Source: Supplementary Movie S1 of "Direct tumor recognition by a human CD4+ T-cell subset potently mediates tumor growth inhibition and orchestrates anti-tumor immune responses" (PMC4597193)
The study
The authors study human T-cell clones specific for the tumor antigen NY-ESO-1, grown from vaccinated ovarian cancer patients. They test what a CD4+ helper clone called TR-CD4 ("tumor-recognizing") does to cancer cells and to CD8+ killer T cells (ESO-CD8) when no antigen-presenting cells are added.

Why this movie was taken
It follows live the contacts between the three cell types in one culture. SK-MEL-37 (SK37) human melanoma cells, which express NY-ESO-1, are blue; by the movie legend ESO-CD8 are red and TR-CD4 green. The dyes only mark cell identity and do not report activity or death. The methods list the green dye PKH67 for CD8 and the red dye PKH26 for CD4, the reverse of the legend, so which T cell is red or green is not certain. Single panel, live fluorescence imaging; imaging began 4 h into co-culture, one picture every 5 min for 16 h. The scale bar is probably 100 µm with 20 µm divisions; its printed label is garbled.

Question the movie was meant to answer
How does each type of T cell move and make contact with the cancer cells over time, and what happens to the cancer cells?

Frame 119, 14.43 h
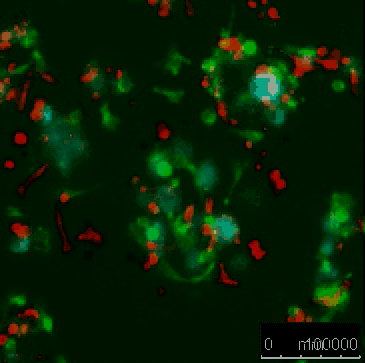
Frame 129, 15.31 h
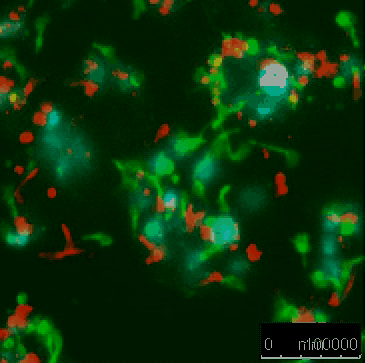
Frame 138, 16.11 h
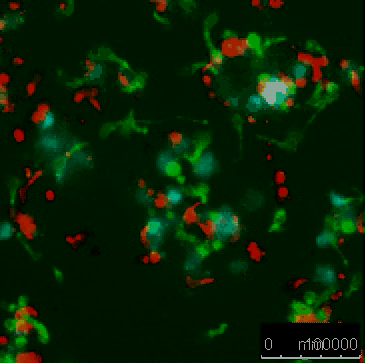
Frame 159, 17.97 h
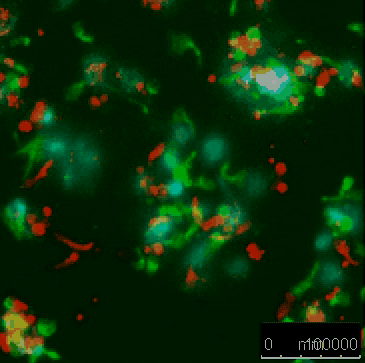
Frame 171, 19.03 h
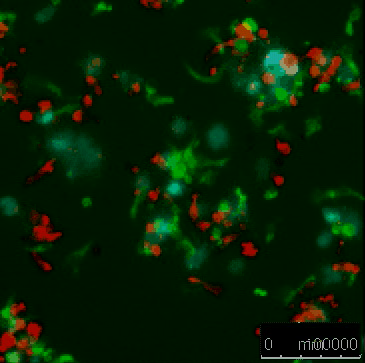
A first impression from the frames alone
Abrupt, lasting collapse of one melanoma cell while neighbours keep their form. Seen: a broad dim cell, about 22-25 µm wide at 14.96 h, becomes a bright compact body about 14-15 µm wide by 15.31 h with ESO-CD8 beside it, and remains compact to 20.00 h. The lower left neighbour does not change in step. Established: apoptotic cells can shrink quickly, but mitotic or detached cells also round up. Inference: the best-localised killing candidate. A mitotic cell would normally divide or re-spread within the nearly 5 h that follow, and neither is seen.

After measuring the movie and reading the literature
Melanoma cell shrinks abruptly beside a T cell
One round melanoma cell, next to a nearly still red-dyed T cell for about four hours, shrank to about three fifths of its width within roughly 20 minutes and stayed shrunken; this fits a T-cell kill, but neither death nor its cause was tested.

No test of death or cause exists here: no death or nuclear marker, no T-cell-free culture, no other movie. What can be checked is the shape change, and that holds.

Seen. One melanoma cell in the central cluster, about 23 px wide (near 23 µm if the bar is 100 µm), contracts to about 14 px between frames 125 and 129, 14.96 to 15.31 h, and stays so to the end. Relative peak blue rises 2.5-fold while total blue rises only about 1.3-fold, so dye is concentrated. Four neighbours keep their width. Flicker and one duplicate frame cannot do this, and the granular start and irregular intermediate speak against refocusing. The cell had been round for about four hours, with a red cell nearly still at its edge. The lower-left neighbour compacts later and more slowly.

Counts. In 55 tracks, 1 passed both thresholds, the reported cell. One more event, at frames 8-16, was confirmed by eye: a dim broad cell that became a bright compact body beside a red cell and was followed to about frame 90. Both collapses coincide with red arriving on the cell. But red arrived on blue cells 10 times and 8 led to no collapse, and half of blue-cell samples have red nearby. In neither event does solid red demonstrably come first: on the target it reaches the body at frame 127, after the first drop; in the second it appears at frame 11, after the blue jump at frame 9, with only a thin process touching before. A shrinking cell may pull its neighbour over itself.

Inferred. Death is the best reading (about 65%); killing by the adjacent red cell about 45%. Cytokine-driven death is a serious rival, since TR-CD4 alone causes SK37 apoptosis in Fig. 1E-F, and contraction without death remains open. Mitosis is unlikely: an already round cell shrank and never divided. Red is probably the CD8 clone, by the legend and the CD4-free panel of Fig. 4A, though Methods say the reverse.

Known. The source says ESO-CD8 attach until lysis, citing this movie. PMC8410835 reports long contact before death, continued contact with the dead body, and CTL that contact without killing. New is only the size curve of one cell. The finding is real, ordinary, and its cause untested.

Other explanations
1. Death from TR-CD4 cytokines or spontaneous death, red cell a bystander (about 20%). For: TR-CD4 alone gives annexin-V-positive SK37 (about 11% day 1, near 29% day 2, against about 3% with none; Fig. 1E, a check, read from bars), reduced by anti-IFN-gamma (Fig. 1F); 8 of 10 red arrivals without collapse. Against: coincidence of red arrival in 2 of 2 collapses.
2. Contraction or detachment without death (about 22%). For: dye kept, no viability marker. Against: compact for 5 h, no drift away.
3. Focus change or a small body entering view (about 9%). For: widefield, total blue up about 1.3-fold; in event 2 total blue also rises. Against: granular before, irregular intermediate, steady position, neighbours in focus.
4. Mitosis or G2/M arrest without death (about 3%). For: round for 4 h; paper shows G2/M accumulation at day 3. Against: an already round cell shrank and did not divide.
5. Flicker, duplicate frame, drift or codec (about 1%): lasting one-cell step.

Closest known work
Nearest: PMC8410835 (opened in passages): long time-lapse of CTL killing, including melanoma; lag from binding to death 1.8 ± 1.5 h, then continued engagement with the dead body ('necrophilic phase'), 15% of CTL contacting repeatedly without killing. Same: long contact, death, continued contact, many contacts without death. Differs: damage reporters, mostly mouse/OVA; here about 4 h adjacency in one cell and no reporter. 
PMC4597193 (source, opened): same movie and general claim, no timing or size curve. 
PMC4011687 (opened in passages): prolonged CTL attachment before caspase-3-positive keratinocyte death. PMC5814191 (opened in passages): CTL-keratinocyte attachment and caspase-scored death. PMC10563152 (opened in passages): tumour-infiltrating lymphocytes with human Mel526 melanoma, apoptosis onset at 5 min per frame, shrinkage cited as an apoptosis feature. PMC6769613 (opened in passages): CTL-melanoma synapse, no matching time course in passages read. 
Left as new: only the measured size curve of one cell in this movie.

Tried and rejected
Pixel-step and compaction-ratio detectors were swamped by moving bright bodies. The per-cell tracker ranked the target second and the event at frames 8-16 first; the latter failed the width threshold (13.8 to 11.5). Third candidate (11,323): viewed in a check, a crowded red-green-blue cluster, not assessable. Fourth (187,263): overlapping cells, not a clear collapse. Other ranked tracks were not viewed, so events could be missed, above all in clusters. Red on the target as blue bleed-through: rejected, it fades by frame 140 while blue stays high. My first reading that red stretching comes before the collapse: withdrawn.

